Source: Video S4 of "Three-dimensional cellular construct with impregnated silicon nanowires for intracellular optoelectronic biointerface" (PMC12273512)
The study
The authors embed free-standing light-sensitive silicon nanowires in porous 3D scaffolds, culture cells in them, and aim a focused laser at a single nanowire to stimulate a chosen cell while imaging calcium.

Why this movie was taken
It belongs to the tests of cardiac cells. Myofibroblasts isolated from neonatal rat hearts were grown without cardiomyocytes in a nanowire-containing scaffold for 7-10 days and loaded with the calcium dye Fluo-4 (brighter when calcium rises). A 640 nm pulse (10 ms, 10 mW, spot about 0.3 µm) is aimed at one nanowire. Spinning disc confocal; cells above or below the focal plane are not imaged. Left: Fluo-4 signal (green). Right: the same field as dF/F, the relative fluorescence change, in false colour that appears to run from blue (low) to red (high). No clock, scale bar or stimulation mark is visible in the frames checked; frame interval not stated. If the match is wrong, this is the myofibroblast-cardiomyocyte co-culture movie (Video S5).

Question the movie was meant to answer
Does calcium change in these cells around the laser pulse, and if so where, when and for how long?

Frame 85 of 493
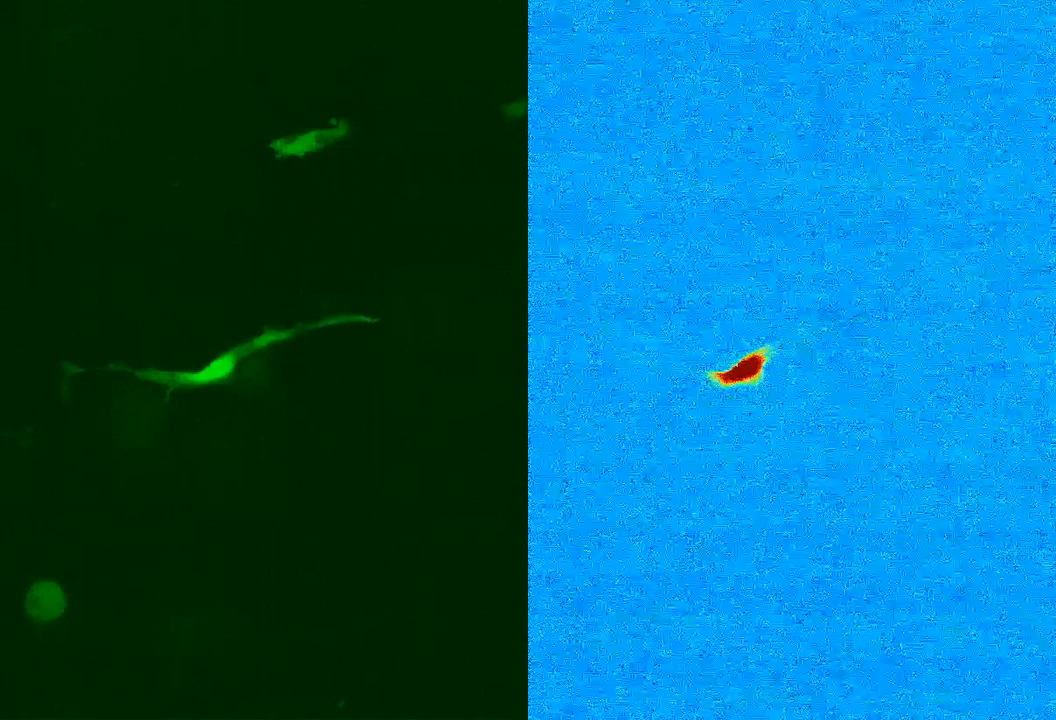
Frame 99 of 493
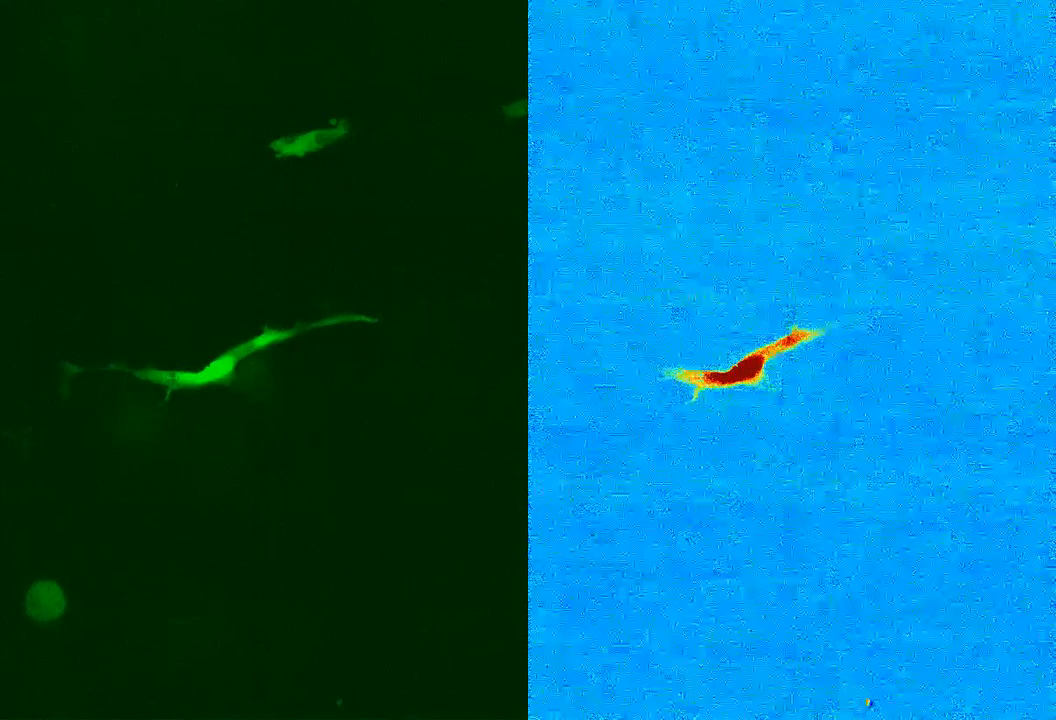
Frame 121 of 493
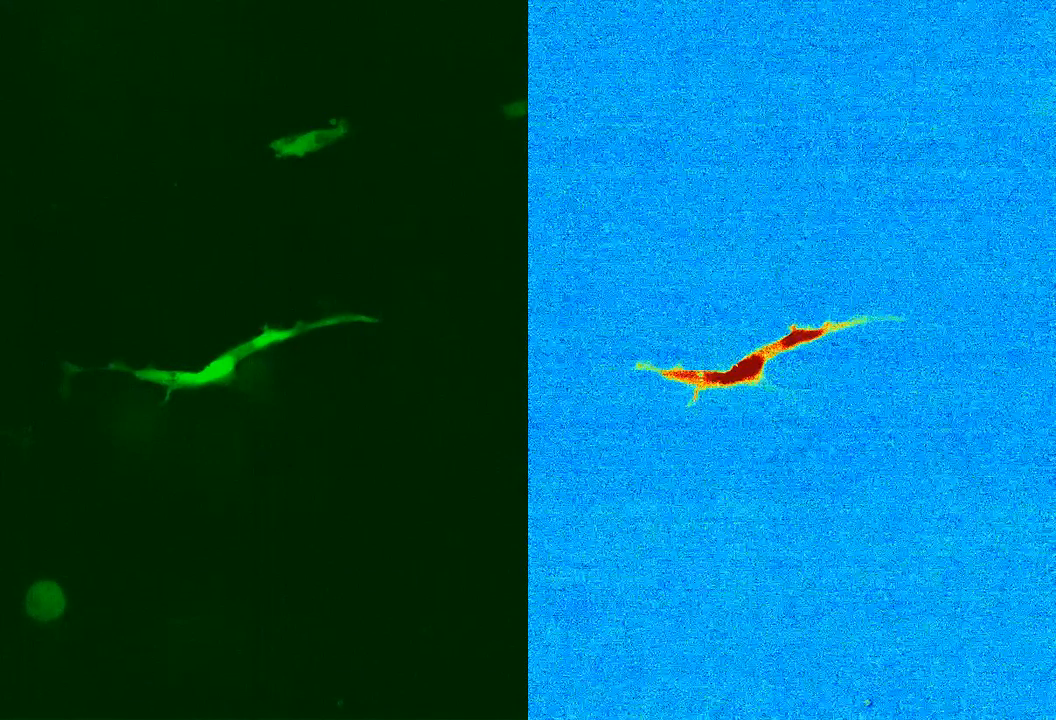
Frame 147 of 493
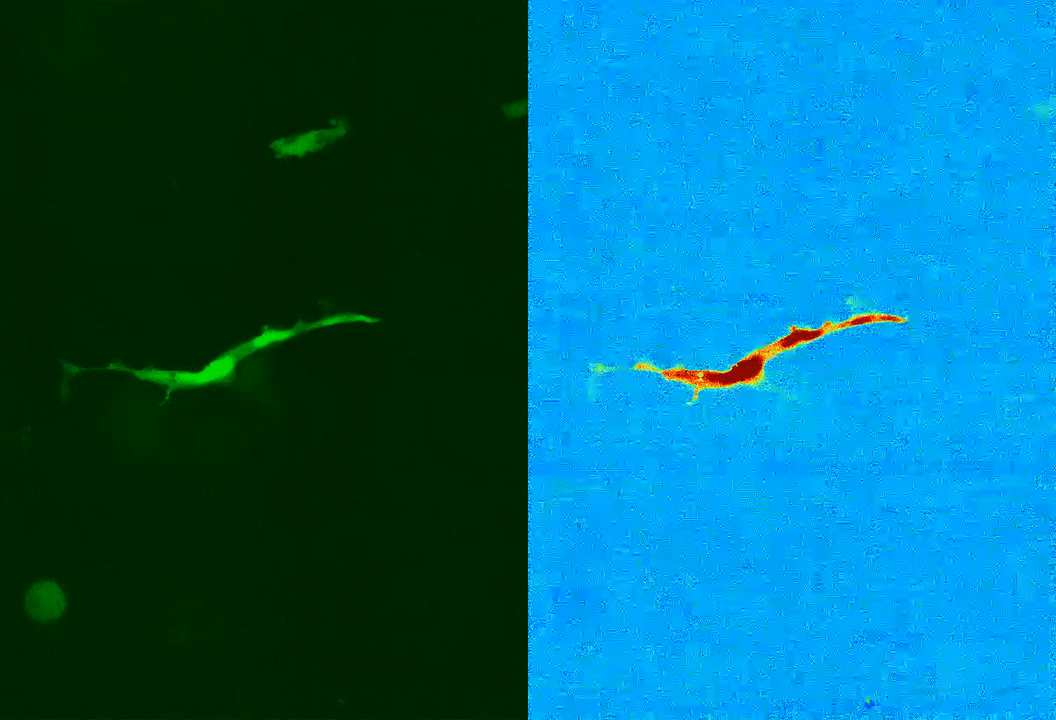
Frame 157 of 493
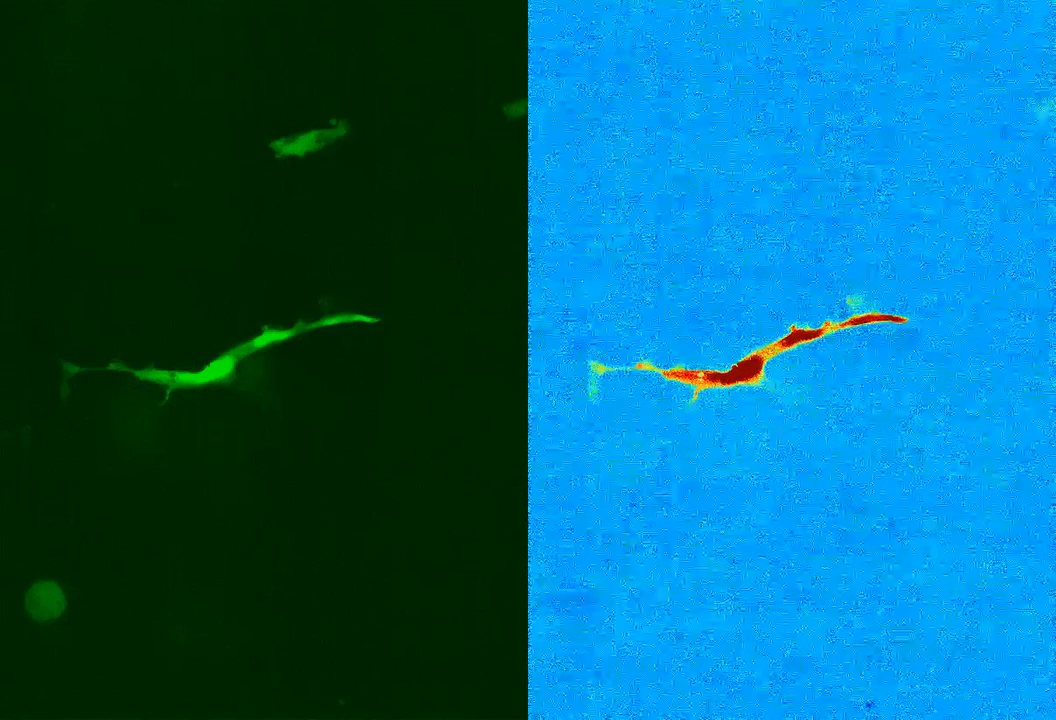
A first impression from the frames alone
Abrupt onset leads to a calcium plateau lasting about 400 frames without visible shortening. Seen: the middle goes from baseline to the top of the scale within one recorded image and is still saturated at frame 493. Outline, fork and tip hold position and dye is retained. Known: emptying a finite store usually gives a transient, because SERCA and PMCA clear the calcium, and high calcium normally drives myosin in myofibroblasts. Inference: a lasting membrane leak at the wire, store-operated Orai entry, or failed pumping. Tension may rise isometrically against the scaffold, or contraction may be uncoupled from calcium. The responding cell in a companion movie recovered, so the plateau is not an inevitable result of the stimulus. Saturation hides any slow decline in the core of the middle.

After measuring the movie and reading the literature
Calcium stays high for 12 seconds after laser
In one heart myofibroblast hit by a laser pulse on a nanowire, calcium jumps within one frame and then falls only slowly while the cell keeps its shape, but the "400-frame plateau" is only about 12.5 seconds and the paper already plots it.

The cause of this plateau cannot be decided from the file: no calcium-free, blocker or membrane-dye test exists, and the recording stops at 15 s. What can be decided is whether the plateau is strange. In this one cell, it mostly is not.

When the wire in the thick middle is hit, calcium there rises between frames 82 and 83 and is still high at the end. That part of the observation is right. But the first reader had no clock. Fig 6B plots this same cell to 15 s with the pulse at about 2.6 s. Matching onset and neighbour peak (frames 83 and 351) gives about 31-32 ms per frame, so the plateau lasts about 12.5 s. That alone does not call for a leak, Orai entry or failed pumps (inference).

The flatness is partly a display ceiling: green pixels in the middle pile up at 205-215. In 5 of 5 unclipped regions calcium is falling, by 32% in the right soma, 23% in the left arm, 13% at each end and 8% in the middle. A 4-5% bleach may contribute to the small losses. The published trace of the middle falls about 10%. This is slow decline, not recovery.

The cell does not shorten: its span is 314.6 px before and 315.5 px at the end, and added 2 and 4 px shifts were recovered. Calcium-linked myofibroblast contractions are about 400 nm, with oscillation periods of 65-84 s (PMC3653915), near one pixel here. Visible shortening was not expected, so uncoupling is not needed.

Duration varies between movies. The elevation is sustained in 2 of 4: a 2D myofibroblast (74% left at movie end) and a 2D dermal fibroblast. It recovers in 2 of 4: a 3D dermal fibroblast in about 250 frames, and the stimulated co-culture cell of mmc6 in about 1 s from a small rise. These two go against slow clearance as a general property and leave room for a cell-specific leak (0.2). The plateau is not inevitable, as the first reader said.

A mixed influx and store-release signal is known for nanoparticle-laser perforation (PMC4409398), and the authors list transient poration but did not study mechanism.

The step and slow plateau are plotted in Fig 6B, the cartoon in Fig S7 even draws a plateau, and the text calls myofibroblast calcium release slow. The one thing left, unchanged shape, is expected. Low interest.

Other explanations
(a) Lasting membrane leak at the wire, 0.2. For: least loss is at the wire (8% against 23-32% in the arms); nanoparticle-laser perforation admits extracellular calcium (PMC4409398); the paper lists transient thermal poration; two other stimulated cells recover, so this cell may differ. Against: dye retained, stable shape, arms falling; ends lost only 13%, which a source at the wire does not predict by itself. Test missing: integrity dye.
(b) Store-operated Orai entry, 0.3 as a contributor (overlaps with the main reading): known in cardiac fibroblasts (abstracts). Test missing: calcium-free medium or blocker.
(c) Failed pumping or cell death, <0.05: arms fall within seconds and the neighbour's signal rises and falls. No follow-up beyond 15 s.
(d) Calcium-contraction uncoupling or isometric tension, untested; <0.05. No traction data, and the expected movement is near the resolution limit.
(e) Saturation creates the flatness: shown for the core; does not create the sustained elevation.
(f) Optical artefact, <0.05: directional spread, late neighbour response, round object unresponsive.

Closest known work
Nearest: PMC12273512 (source, opened): same cell, same plateau plotted in Fig 6B. What is left as new is only the measurement that shape does not change, which is expected.
PMC3653915 (passages opened): spontaneous calcium oscillations in myofibroblasts, periods 65-84 s, contractions about 400 nm; same cell class, not laser-evoked.
PMC4409398 (passages opened): gold-nanoparticle laser perforation, Fluo-4 rise lowered by EGTA; different particle and cell.
PMC7771078 (passages opened): laser ablation in rat cardiac cultures; neighbouring fibroblasts give a rapid transient and recover faster than myocytes. This runs against slow recovery as a general fibroblast rule, but concerns neighbours of a killed cell.
PMC5374400 (opened, no matching passage), PMC9725120 (abstract only): store-operated entry in cardiac fibroblasts, rival b only.

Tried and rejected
Bleaching or drift as the cause of the plateau: rejected. Contraction by registration and half-maximum edges with shift controls: none found (first script failed). Frozen or spliced video: rejected, as arms, tip and neighbour keep changing. First ROIs in mmc4 and mmc2 missed the stimulated cell; the mmc4 cell was found at about x 165, y 430 by difference image. "Sustained calcium is typical of myofibroblasts here": dropped after mmc6. Two of four mmc6 patches drift or show no bump; the two 8-12 px radius patches on the cell and one at its lower right show it. Searches for the group's earlier nanowire papers returned only the source.

